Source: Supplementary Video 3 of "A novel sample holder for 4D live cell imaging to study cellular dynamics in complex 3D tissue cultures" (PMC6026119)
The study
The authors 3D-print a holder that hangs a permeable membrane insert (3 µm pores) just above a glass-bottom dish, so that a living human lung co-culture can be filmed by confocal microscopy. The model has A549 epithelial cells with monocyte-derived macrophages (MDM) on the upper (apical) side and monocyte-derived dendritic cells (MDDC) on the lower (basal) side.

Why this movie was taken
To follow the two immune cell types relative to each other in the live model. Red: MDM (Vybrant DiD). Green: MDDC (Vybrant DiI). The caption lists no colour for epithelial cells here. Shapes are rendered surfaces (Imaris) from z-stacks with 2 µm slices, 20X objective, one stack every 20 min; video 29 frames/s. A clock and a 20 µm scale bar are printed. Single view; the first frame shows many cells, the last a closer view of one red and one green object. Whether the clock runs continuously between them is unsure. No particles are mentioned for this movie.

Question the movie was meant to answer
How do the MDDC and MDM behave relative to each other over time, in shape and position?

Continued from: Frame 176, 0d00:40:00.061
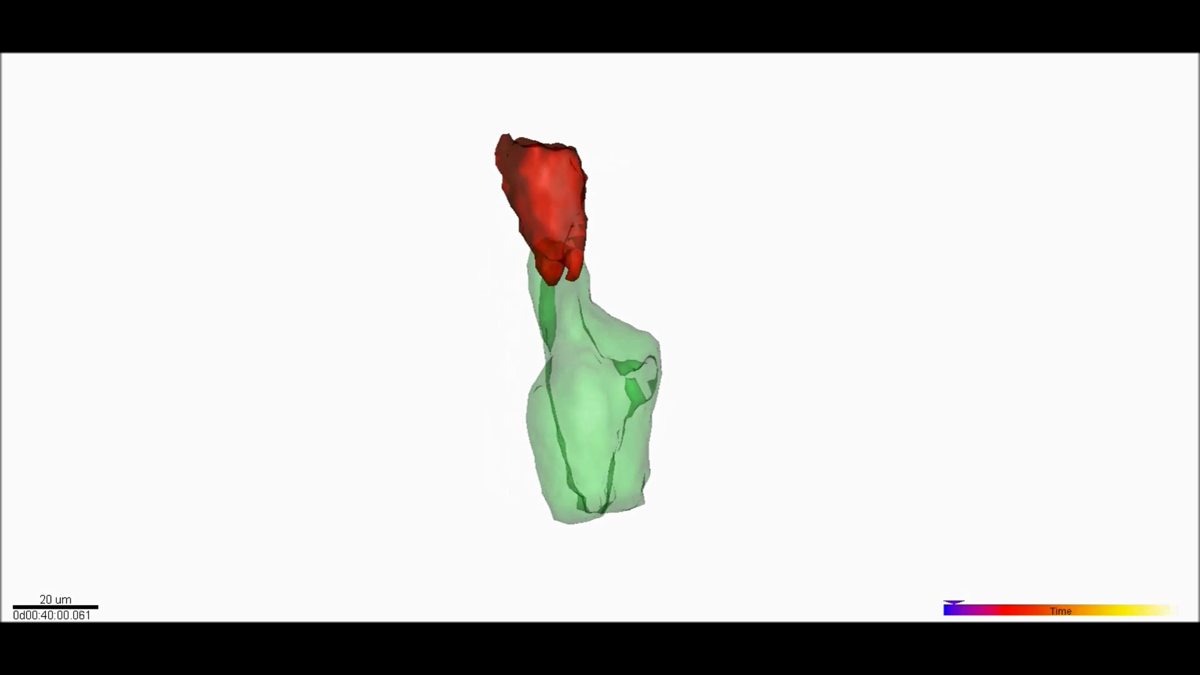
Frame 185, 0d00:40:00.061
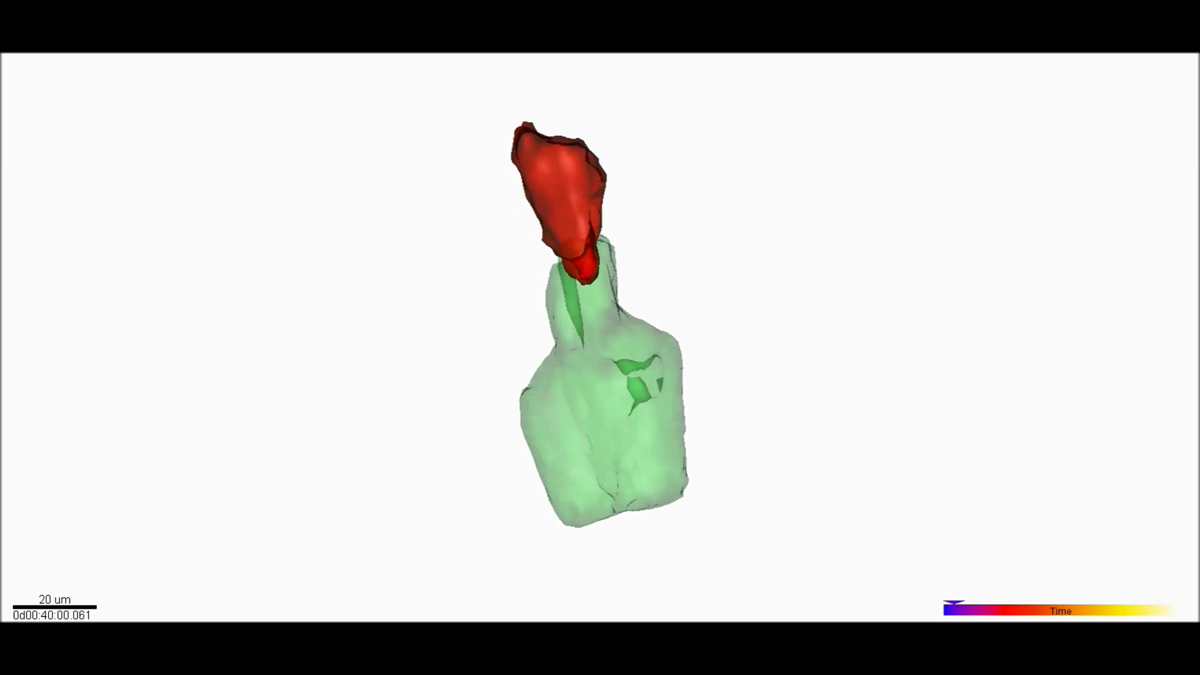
The pair is still held at 40 min while the view turns, so the macrophage's merging prongs and the broadening dendritic body are not cell behaviour.

The macrophage's tip stays at the top of the dendritic cell as its two prongs line up one in front of the other. The dendritic cell's upper part now separates into a shorter and a taller lobe, with a slit between them, and the macrophage tip lies over this notch. Through near edge-on views the prongs have stayed within the outline of the narrow upper part, so the tip could sit at the mouth of a cleft, partly flanked by dendritic lobes, rather than well out to one side. That would enlarge the area available for signalling or material transfer, but touching membranes remain unresolved.

The slit is darker than the lobes, not clear, so it is more likely a fold or an overlap of the two lobes in this view than a gap in the surface. From this side the dendritic body spans about 40 µm and its deep groove is barely visible, so it still cannot be decided whether it is one folded cell or several merged ones.

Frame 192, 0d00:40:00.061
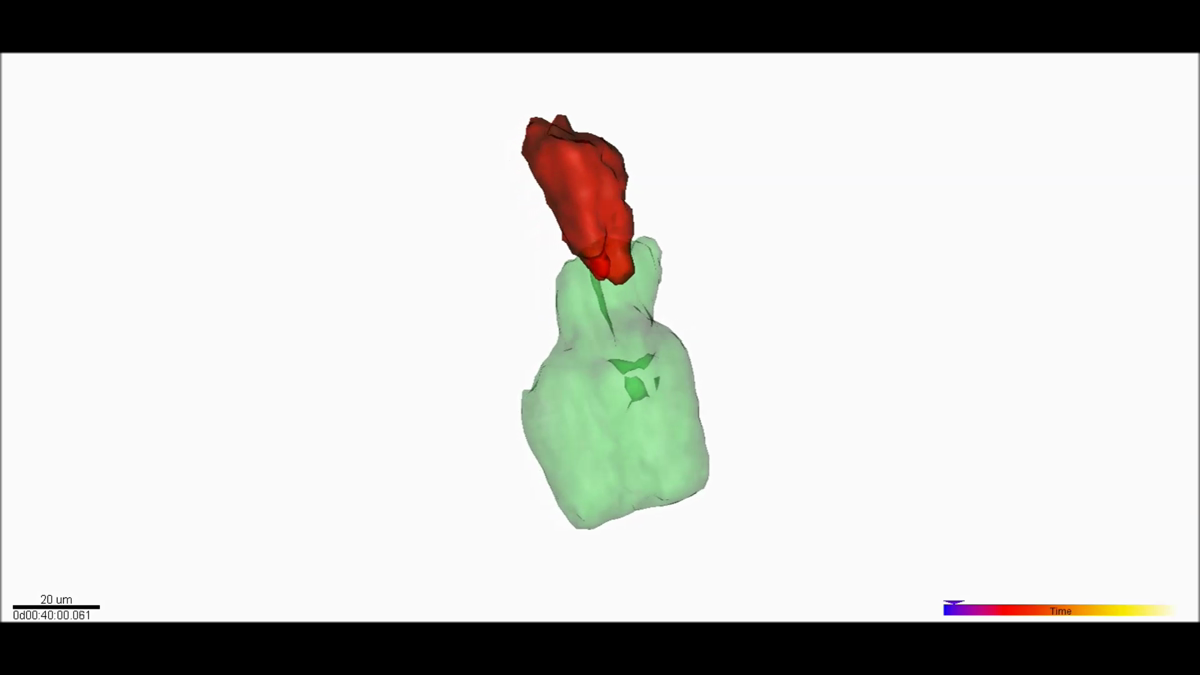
The pair is still held at 40 min while the view turns, so the spreading dendritic lobes and re-separating macrophage prongs are not cell movement.

The dendritic cell's upper part proves to be two lobes diverging from a shared base, together about 24 µm across, with the macrophage's tip over the notch between them. The tip reaches roughly 5 µm below the top of the shorter lobe and 10 µm below the taller one. It has kept this place, inside the outline of the upper part, through a turn of about 160 degrees that included broad and edge-on views. That favours a macrophage ending at the notch itself over one lying well to one side of it. Only the tip overlaps the lobes and the macrophage body stands free above them, so engulfment is not supported. An overlap of this size is still within what axial blur could produce.

The two lobes could be separate upward processes of one dendritic cell or belong to two apposed cells.

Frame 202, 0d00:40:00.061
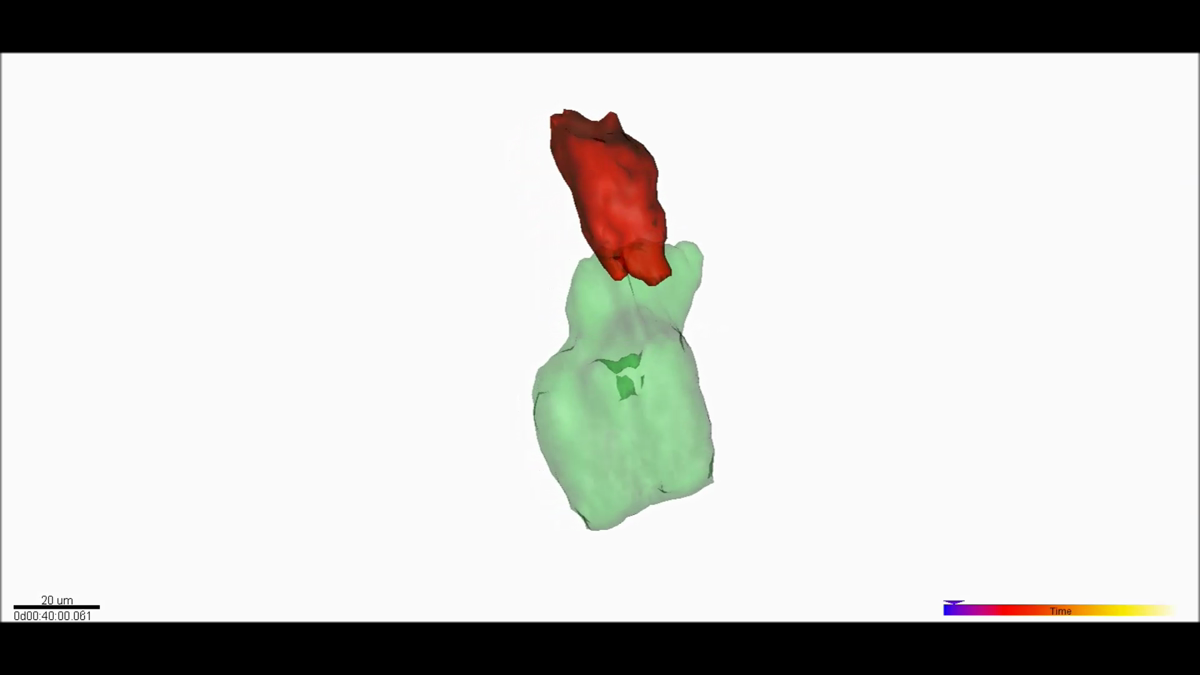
The pair is still held at 40 min while the view turns, so the dendritic lobes spreading from about 24 to 30 µm and the macrophage prongs separating are not cell movement.

The macrophage keeps its forked tip over the notch between the lobes, at nearly the same depth as before, which again supports real proximity. The slit below the tip narrows to a fine line as the view turns, and the two lobes run together beneath it. It is therefore more likely a crease or narrow fold in a joined base than a wide cleft into which the macrophage could reach deeply.

Seen broad here but only about 14 µm wide edge-on, the dendritic cell's upper part is probably a flattened, two-lobed sheet, as dendritic cells often form, though two apposed cells rendered together remain possible. Such a sheet would offer the macrophage more surface for signalling than a thin process, but neither membrane contact nor exchange is shown.

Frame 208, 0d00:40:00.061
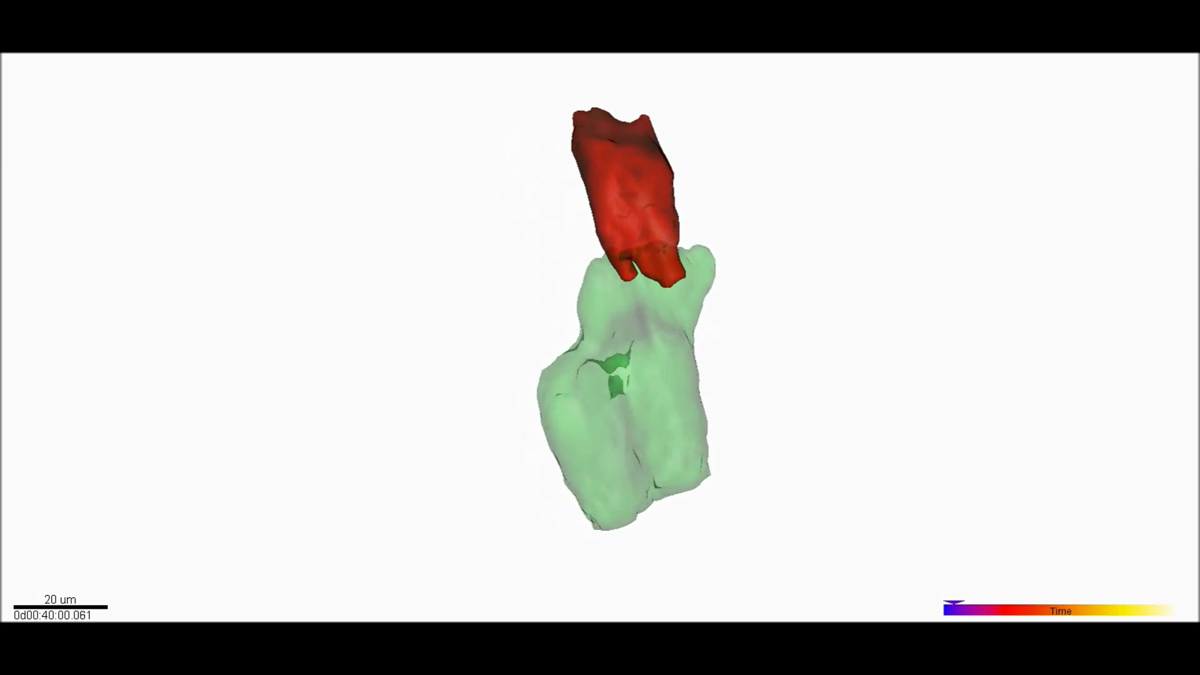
The pair is still held at 40 min while the view turns, so the dendritic cell's deepening groove and the macrophage's separating prongs are not cell movement.

This side closely matches the overview's viewpoint at 40 min, with the same groove, pits, two lobes and forked tip, which confirms that the pair is the middle one followed there. Its approach before 40 min and separation by 1 h 40 min therefore belong to these same cells, as far as 20-minute steps allow them to be followed.

The groove between the dendritic cell's two columns runs from the dark pits below the upper part to a notch in the lower margin. The fine crease under the macrophage's tip fades, leaving a smooth bridge between the lobes. That continuity alone would suit one folded cell. But one lobe was an almost separate body at 20 min and joined the other only by 40 min, so two apposed cells, or two processes, rendered as one remain at least as likely. The pits are darker rather than clear, and are probably infolded surface rather than holes.

The macrophage's prongs still overlap the upper lobes by roughly 8 to 9 µm, close to the earlier value. Continued proximity is therefore supported, but not membrane contact or exchange.

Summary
The model rebuilds the airway's immune barrier: macrophages sit on and probably among epithelial cells on a porous membrane, with dendritic cells below, and processes could meet across the barrier. From 0 to 1 h 40 min, the two populations kept to their own tiers, and no cell body visibly crossed.

The central event is a meeting in the middle of the back row. By 20 min a two-column dendritic cell raised a tall lobe, a rounded dendritic body appeared beside it, and macrophages extended down toward both. At 40 min the lobes were joined and a forked macrophage end reached between them. The overlap persisted at 1 h, only grazed one lobe at 1 h 20 min while the other stretched into a sideways process, and was gone by 1 h 40 min.

Elsewhere macrophages cycled between lobed and compact shapes, probably through actin-driven protrusion and retraction, and formed brief pairings. Most dendritic cells held position while folding, spreading or withdrawing their edges. A large armed body appeared near the viewer by 20 min, by migration or by crossing the rendering threshold. At 1 h 40 min a macrophage stalk reached down beside another dendritic cell.

The closing sequence holds the middle pair at 40 min and turns the view through a full circle, so it shows arrangement and no behaviour.

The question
The movie answers much of it. Both cell types change shape, macrophages change position more than most dendritic cells, and approaches between the types come and go while the tiers stay separate. The middle pair's overlap was seen at 40 min and 1 h and was ending by 1 h 20 min, so it lasted at least 20 minutes and, apart from an earlier tip overlap at 20 min, no more than about an hour.

The full turn best supports close proximity: the macrophage's prongs stay within the outline of the dendritic cell's upper part from every side, overlapping it by roughly 5 to 10 µm. Axial blur could produce that overlap, so membrane contact is unproven. With 20 min between stacks, paths and cell identities remain uncertain, and whether anything was exchanged is not answered.

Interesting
First, macrophage and dendritic cell seem to reach toward each other before meeting and reshape again as they part. This could be a brief sampling encounter; in similar co-cultures the two cell types build a transepithelial network of interdigitating processes (PMC2039730), and dendritic cells push actin-rich processes through 3 µm pores (PMC5099832). Confidence is moderate for proximity and low for contact. Imaging every 1 to 2 min with membrane and membrane-position markers, then electron microscopy of the same pair, would test contact; labelled cargo in the macrophage would test transfer.

Second, macrophages seem more mobile and change partners within about 20 min, while most dendritic cells stay put. This could mean surface patrol above slower sampling. Confidence is moderate for these 100 minutes, because perspective exaggerates nearby movement. In the authors' longer movie, lasting about 16 h, some dendritic-cell tracks also run tens of micrometres, so they are not fixed. Tracking cells in the raw stacks, with and without an actin inhibitor, would test it.

Third, the dendritic object stands about 60 µm tall, with a two-lobed, flattened upper part about 30 µm broad and more than 10 µm thick, too wide for one 3 µm pore. One lobe was nearly separate at 20 min, so it could be merged cells or several processes blurred together, or a sheet beneath the membrane. Confidence in any one is low. Nuclear, membrane and actin labels, with bead-measured axial blur, would separate these.

